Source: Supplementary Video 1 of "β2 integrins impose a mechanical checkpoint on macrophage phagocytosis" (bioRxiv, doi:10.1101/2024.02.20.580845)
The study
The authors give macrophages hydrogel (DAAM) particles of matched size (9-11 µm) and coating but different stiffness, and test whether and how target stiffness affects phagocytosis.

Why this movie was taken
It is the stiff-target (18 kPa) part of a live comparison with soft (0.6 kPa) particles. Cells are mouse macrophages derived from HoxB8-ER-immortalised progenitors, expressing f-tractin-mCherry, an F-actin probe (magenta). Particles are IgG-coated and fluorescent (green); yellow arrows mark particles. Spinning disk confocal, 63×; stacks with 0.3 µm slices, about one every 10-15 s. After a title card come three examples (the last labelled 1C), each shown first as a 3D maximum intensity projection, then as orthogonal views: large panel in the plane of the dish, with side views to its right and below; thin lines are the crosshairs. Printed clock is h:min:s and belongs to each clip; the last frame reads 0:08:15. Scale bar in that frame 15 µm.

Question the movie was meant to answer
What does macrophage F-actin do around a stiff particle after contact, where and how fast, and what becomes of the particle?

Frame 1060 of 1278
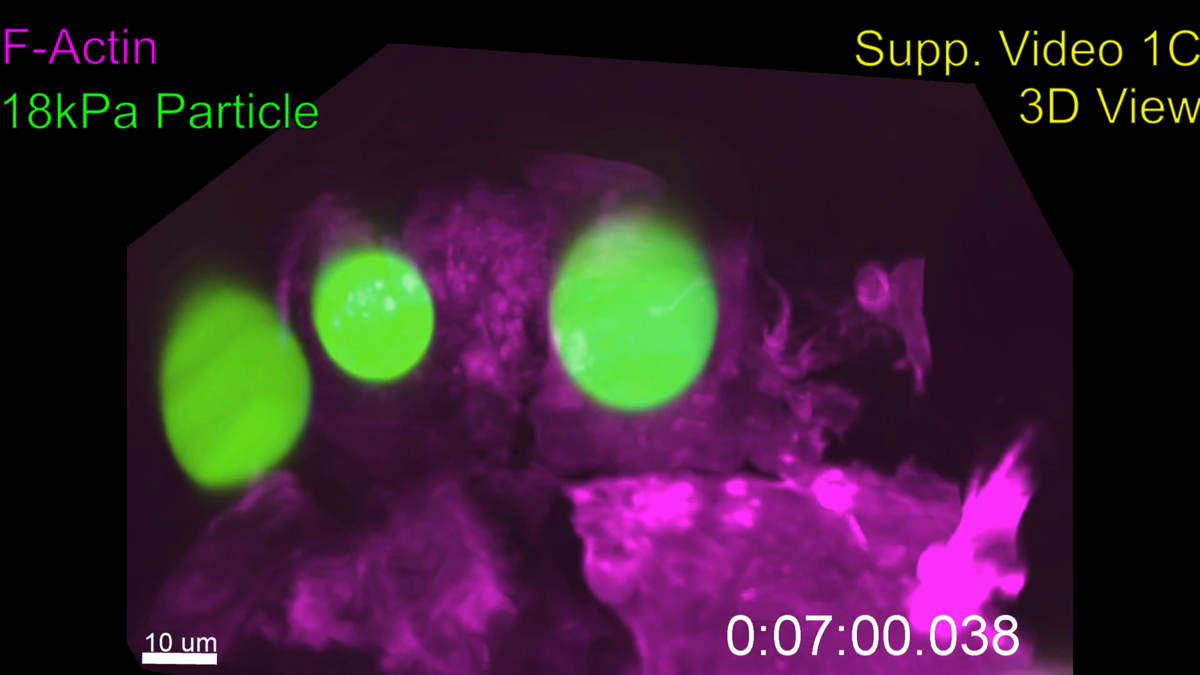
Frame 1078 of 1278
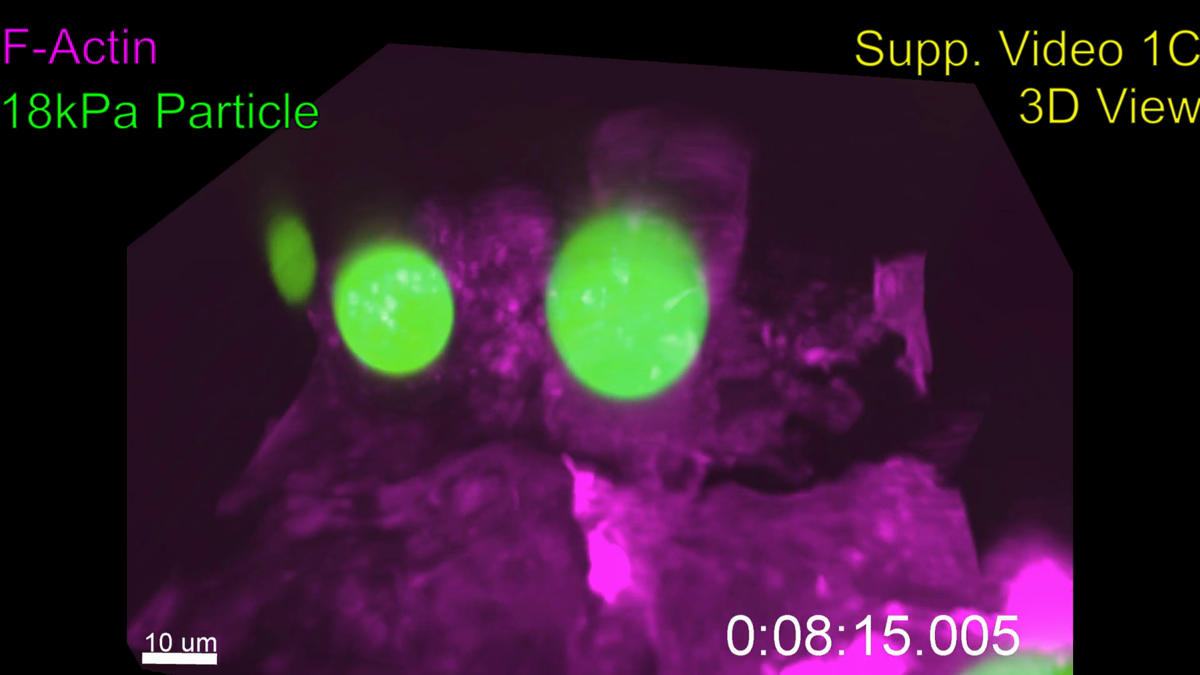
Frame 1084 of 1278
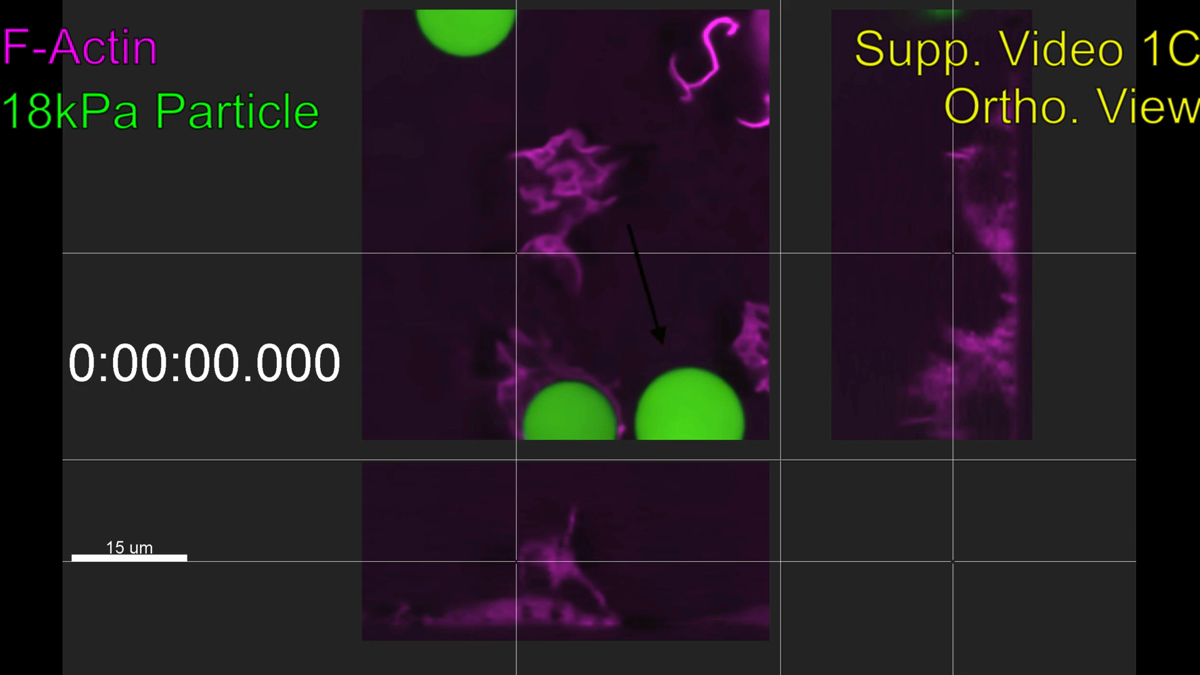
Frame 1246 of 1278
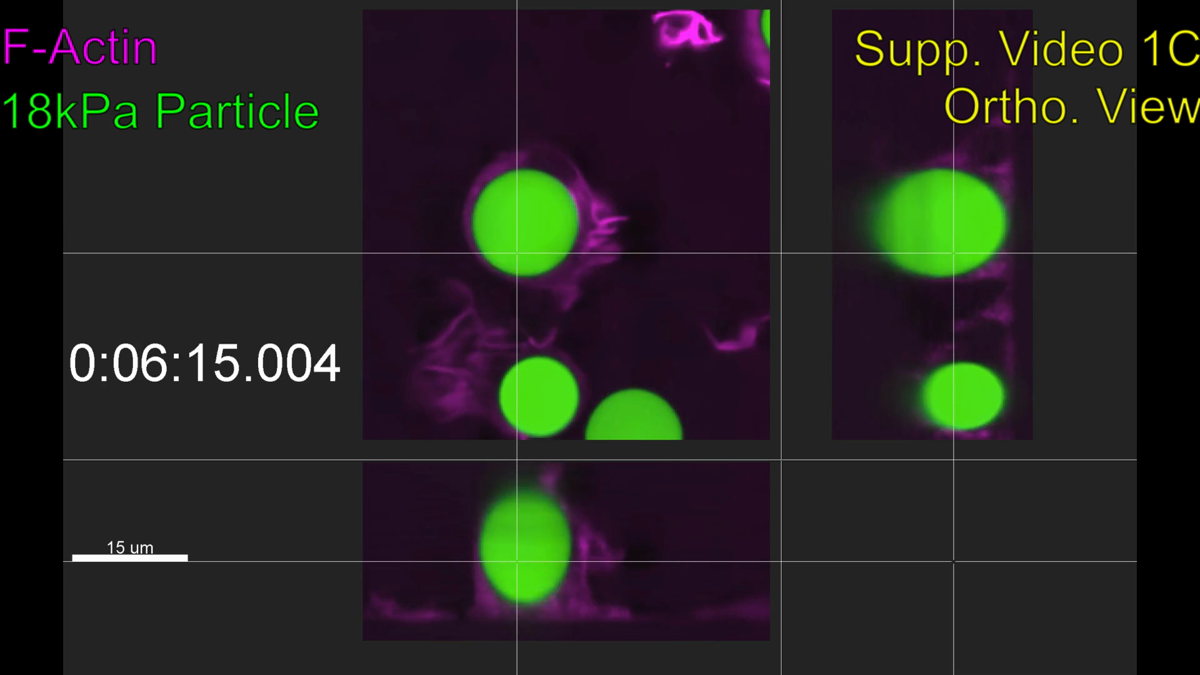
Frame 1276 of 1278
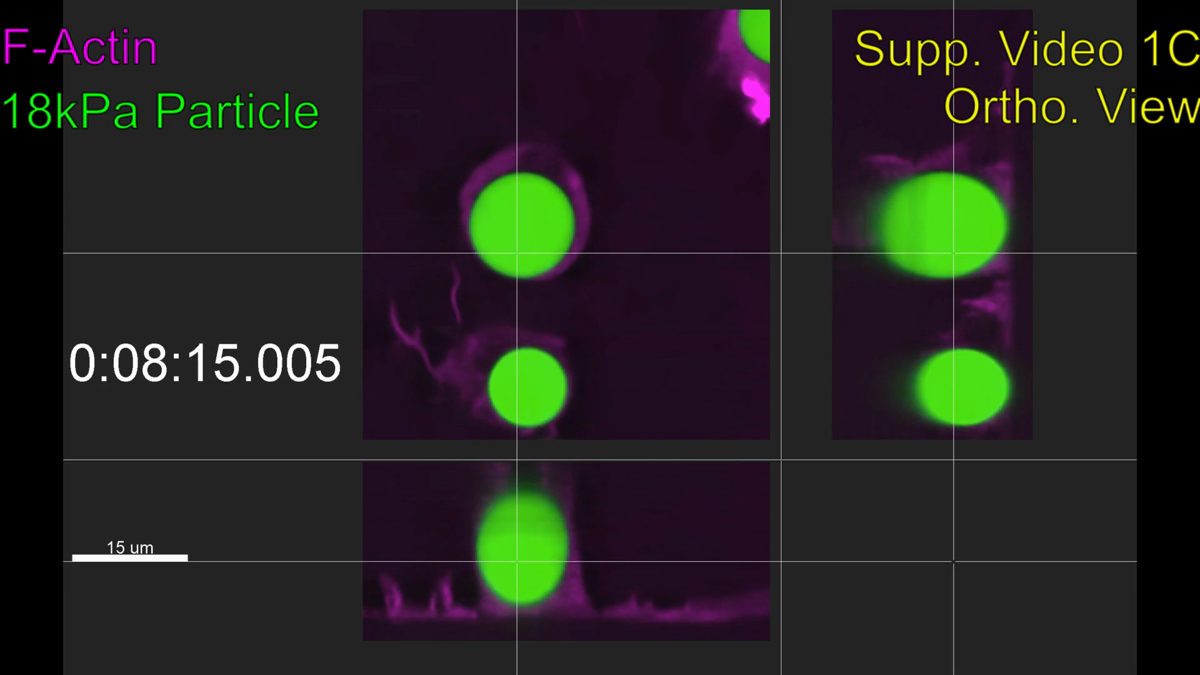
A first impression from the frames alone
Two opposed F-actin crescents flare on a covered particle, which moves away from each in turn. Seen: after F-actin has reached the far pole, a thick crescent flares at about 4:30 and the particle moves 3-4 µm directly away by 5:00. A second crescent on the opposite side at about 5:45 accompanies roughly 3 µm of return. Both fade within tens of seconds. Established: transient F-actin on phagosomes has been reported, including on hydrogel phagosomes (PMC8585483). Inference: alternating bursts could push a near cell-sized rigid target back and forth, perhaps to seat it or test whether it yields. With only two events, chance pairing or pulling by the opposite cortex remains possible.

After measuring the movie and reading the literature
Actin flare travels around and may nudge bead
In one macrophage that had wrapped a stiff bead, a bright actin patch flared on one side as the bead slid away from it; the bead was already sliding back before a second patch flared, and that patch travelled around the bead rather than sitting opposite the first.

The tests that would establish a push (fast sampling, actin or myosin inhibition, a sealing dye, many cells) cannot be run on these movies, and the time-order test that could be run did not favour one. What follows is one bead in one cell.

The first reader saw two opposed actin crescents shunting a covered bead back and forth. The first half holds; the second does not.

At 4:15-4:45 in clip 1C a thick F-actin crescent appears on the right to lower-right flank, in XY, XZ and 3D views. Ring asymmetry rises from 79 to 640 in 15 s and is back to 62 by 5:00. Between 4:15 and 5:00 the bead travels about 3.6 µm by the printed scale, 20-30 degrees off directly away. The neighbouring bead moves about 0.6 µm in another direction, and by eye the near-side cell edge stays while the opposite wall bulges; drift and simple cell translation are poor explanations. An upward step of 1.15 µm before the flare shows it cannot claim all the motion.

The return starts at 5:00, when the ring is almost symmetric, and about 3 µm is complete by 5:45, when the second crescent peaks. That crescent lies about 90 degrees from the first and is one phase of a patch travelling left, below, lower right, then upper right by 6:15. The 0.8 µm step after its peak points directly away, but steps after neighbouring phases are 26-70 degrees off, and a weak patch at 7:15 is not followed by motion away.

Asymmetry anticorrelates with the next displacement (-0.52, beyond 19 circular shifts), but equally with the previous one (-0.55), and falls to -0.23 without four time points. Beads without this event give -0.34, -0.22, +0.30 and, during cup closure, -0.60. Correlation is therefore weak evidence.

The event is in 1 of 4 covered beads tracked and 1 of 3 flare episodes. The 1A arrowed bead carries a lasting asymmetry of up to 0.33 of mean, near the 0.43 here, yet hardly moves. Video 3 shows no clear match; Video 2 is no test.

The figures showing this experiment, 3 and S4, and the searched text and supplement do not report it. Flashes that move around phagosomes are published (PMC2920849), as are F-actin shells on hydrogel phagosomes (PMC8585483). What remains new is one coincidence of a one-sided flash with displacement of a stiff, large target. Pushing, pulling by the far cortex and cell shape change all remain open; seating or stiffness testing is speculation.

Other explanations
(1) Far-side cortex or myosin pulls the bead and actin fills the vacated gap: about 30%. For: displacement and crescent are simultaneous at 15 s, the preceding-step correlation is as strong, upward motion comes first. Against: the far wall thins and bulges instead of brightening, and the flare is visible at 4:15 before the leftward motion. 
(2) Whole-cell crawling or shape change moves bead and actin: about 20%. For: upward drift throughout, ruffles at right after flares. Against: near-side edge stays (by eye). 
(3) Late cup closure rather than a sealed phagosome (a question of state, compatible with the others): cannot be excluded; sealing unmeasured, top of stack dim. 
(4) Chance pairing in one cell: about 7%; one strong event only. 
(5) Artefact (drift, slice, display): about 3%; XY, XZ and 3D agree and the neighbour does not follow. Saturation does mean peak intensity is a lower bound. 
(6) Deliberate seating or stiffness testing: no evidence here.

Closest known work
PMC2920849 (Johnston & May 2010; opened by keyword), the nearest: repeated actin flashes on macrophage phagosomes, 'moving in waves or ruffles around the phagosome' in 3D, Arp2/3-WASP dependent; cites earlier flashes on Listeria phagosomes and latex beads. Same: transient, repeated, travelling F-actin on a phagosome. Differs: Cryptococcus, long after uptake, only on permeabilised phagosomes, very rare on latex and IgG beads; flashes do not propel expulsion. 
PMC8585483 (Vorselen 2021; opened): same kind of hydrogel particle, occasional F-actin shell after uptake, compression, soft-target popping; no one-sided flare with displacement in the passages read. 
Not opened, abstracts only: PMC5719076 (size-dependent phagosome transport), PMC12111861 (actin waves in frustrated phagocytosis), PMC3022777 (force in Dictyostelium phagocytosis). Yam & Theriot and Liebl & Griffiths are known only through PMC2920849; one attempted id was not in the collection. 
Left as new: only the coincidence of a one-sided flash with displacement of a stiff, large target, seen once.

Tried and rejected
XZ footprint-edge tracking (limited by its search floor) and radial edges toward the neighbour were discarded. Automatic left-wall gaps at 4:30-5:00 (3.0-4.7 µm) disagree with the thinner wall in the kymograph, so wall thinning is by eye. Whole-cell mask centroid was rejected because the mask contains the bead. Bead diameter: 13.7-14.3 µm around the flares, no dip. Clock crop missed; times read from full frames. 1B excluded as a control: cup closing, crosshair in the ring, assumed scale. 1A left bead gave too few points. 'Opposed' crescents and 'return driven by the second crescent' were rejected.

